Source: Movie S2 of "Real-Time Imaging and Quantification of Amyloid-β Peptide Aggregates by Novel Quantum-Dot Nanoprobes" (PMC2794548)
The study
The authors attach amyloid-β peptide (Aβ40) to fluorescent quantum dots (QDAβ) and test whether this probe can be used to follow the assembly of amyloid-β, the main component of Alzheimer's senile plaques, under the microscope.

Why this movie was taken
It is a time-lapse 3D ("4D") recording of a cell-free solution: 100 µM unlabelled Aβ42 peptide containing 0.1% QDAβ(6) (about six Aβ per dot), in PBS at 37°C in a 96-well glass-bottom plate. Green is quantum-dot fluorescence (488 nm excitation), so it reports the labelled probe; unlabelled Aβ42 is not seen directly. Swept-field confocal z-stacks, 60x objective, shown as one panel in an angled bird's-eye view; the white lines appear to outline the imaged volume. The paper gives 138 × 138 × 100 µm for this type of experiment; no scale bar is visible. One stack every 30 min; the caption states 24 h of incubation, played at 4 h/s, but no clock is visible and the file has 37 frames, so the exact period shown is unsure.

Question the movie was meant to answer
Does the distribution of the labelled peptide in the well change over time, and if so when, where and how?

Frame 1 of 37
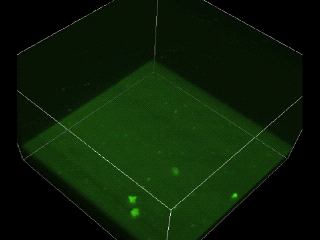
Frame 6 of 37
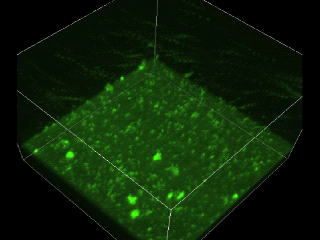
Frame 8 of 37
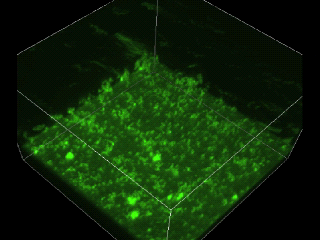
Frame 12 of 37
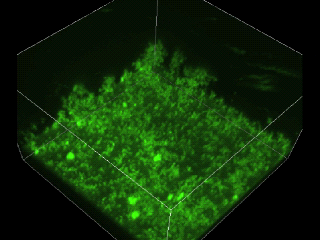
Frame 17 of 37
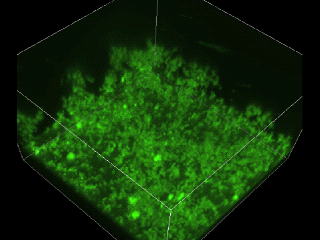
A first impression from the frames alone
An aggregate hovers in place above a dark gap before a mound fills in around it: a hint of an unlabelled Aβ42 scaffold. Seen: a small aggregate lies above the deposit at frames 9, 10 and 11, dropping slightly after frame 9 and then nearly holding its place. Other suspended material in the same frames appears as drifting streaks. At frame 12 a broad mound occupies the place. Inference: a free body should drift or sink within 30 min, so something dim may hold it up. Only about 0.1% of the peptide carries probe, so Aβ42 strands or gel with little probe could bridge the gap. In that case the visible deposit is only the well-labelled part of a larger network, and capture would start on threads the probe does not show. Support hidden by the viewing angle, or three different flocs at a similar place, could also explain it.

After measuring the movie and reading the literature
A clump hovers, perhaps anchored outside the view
In one recording, a small clump of labelled amyloid stays about 25 micrometres above the glass in three successive images before the pile fills in around it, but it lies at the cut edge of the imaged box, so it may be part of a clump just outside the view and gives no real evidence of a hidden unlabelled scaffold.

The tests that would settle this, images beyond the edge of the box, faster imaging and a second label, cannot be run from the files. What follows is one body in one sample.

As amyloid-β clumps in this well, pieces form in the liquid and settle into a fluffy pile on the glass. The first reader noticed one piece that seemed to hang above the pile before a mound filled in around it, and asked whether unlabelled peptide held it up.

The hanging piece is seen in 3 of 3 frames and in both views. Movie S1 is the same recording from another direction, which allows triangulation. With a camera fitted to the drawn box and 4 of 4 glass-bound blobs as a check, the piece lies about 29, 23 and 22 µm above the glass at frames 9, 10 and 11. At frame 9 near-background darkness separates it from the pile in both views. At frame 11 its lower lobe nearly meets the pile in S1, but the main view keeps a gap, so a labelled stalk is not demonstrated.

Whether it is one body is less sure. Its shape matches well between frames 10 and 11, poorly between 9 and 10, and always less than a settled mound does. A floc sat at the same place at frame 7, with none detected at frame 8. It is not unusually compact: 12 of 24 detached bodies are streaked and 12 are not. If it is one body, some support is a fair inference, since from the paper's deposit density it should otherwise sink to the glass in about a minute.

Its position suggests what kind of support. It is 2-4 µm inside the rear face of the box, and a second hovering piece is about 1 µm from that face: 2 of 2 triangulated. The mound that follows lies there too. The simplest account is the tip of a floc anchored just outside the view, about 45% likely. The outside material is not seen, and rear-face bodies are also the easiest to notice.

The hidden scaffold has no positive evidence. The paper shows dots spaced along individual fibrils, and a fibril dye follows the dots without obvious dye-only bridges. One normally labelled fibril could be too dim to show here, so a dark gap does not require probe-poor peptide.

The paper already says that aggregates from solution precipitate on the pile, without describing hovering. Later quantum-dot work shows similar 3D growth. The observation stands; the scaffold does not follow.

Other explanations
(a) Successive different flocs near one place, about 27%. For: f9-f10 match no better than some wrong matches; a floc at the site at f7 but not f8; case picked after the fact; 12 of 24 other detached bodies are also compact. Against: only 3 of 21 detached components in S1 had a neighbour within 6 px in the next frame, versus 3.5% by random sideways shift, so repeats at one place are uncommon. That count dropped this body at f10-f11 because it merged with the deposit at the lower threshold, so it is background, not a direct test. f10 and f11 share a Y shape.

(b) Thin, normally labelled fibrils inside the box, below display visibility, about 18%. For: dots are spaced along single fibrils in Fig. 3c-d; one fibril would be far dimmer than a floc; coarse grey steps; S1 link rises 23 to 39 to 55. Against: main view stays at 31-32; haze elsewhere gives similar values (24-41 at most control positions).

(c) Unlabelled or probe-poor Aβ42 network, the first reader's idea, about 5%. For: a dark gap cannot exclude it. Against: regular probe insertion (Fig. 3c-d); a fibril dye follows the dots with no obvious dye-only bridge (Fig. S3), though wide-field, 20x, 50 µM, day 1, judged by eye. The deciding test, a second label in this well, was not done.

(d) Flow-balanced suspension or rendering effect, about 5%. Two views agree within 1.3 px, but both come from the same stacks, so they do not exclude an acquisition effect.

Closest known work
Nearest opened: PMC2794548 (the source): same data; reports solution aggregates precipitating on the deposit, and labelled fibrils. What is left as new is one undescribed detail, a floc seen clear of the deposit in three frames at the box edge.

PMC7139405 (opened, keyword passages): real-time 3D quantum-dot imaging of Aβ, tau and α-synuclein; mesh-like aggregates that thicken with time, dots bound evenly along fibrils; no hovering or hidden scaffold in passages read. PMC6384891 (opened, keyword passages): screening with 3D time-lapse of tau and Aβ; same method, no such event in passages read. PMC9953743 (opened, keyword passages): lysozyme fibrils form low-density 3D gel clusters; similar loose flocs, another protein, not tracked. PMC8836192 (opening only, not opened): labelled Aβ42 variants form fluorescent fibrils; about labelling, not hovering.

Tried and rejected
A pinhole model with fixed box proportions fitted poorly (corner errors to about 10 px); replaced by a free projective camera per view (<=0.4 px). A first blob check misfitted by 6-8 px because I used sheet coordinates; native pixels gave <=0.5 px. Link brightness in S1 alone suggested a labelled stalk at f11, but the main view kept a gap, so contact is not claimed. A wide corridor in the main movie included the deposit itself and was discarded. The lower tip triangulated at about 35 µm box height, above the deposit, so S1 contact may be line-of-sight overlap. Compactness as proof of anchoring was dropped: 12 of 24 detached components are equally non-streaked and the body itself is elongated in the main view at f11. Template matching cannot prove identity f9-f10. A first guess for the f12 piece in S2 misfitted by 2.9 px and was remeasured. A third hovering piece in S1 (f9-11, rear-left corner) was measured in one view only and is not used.

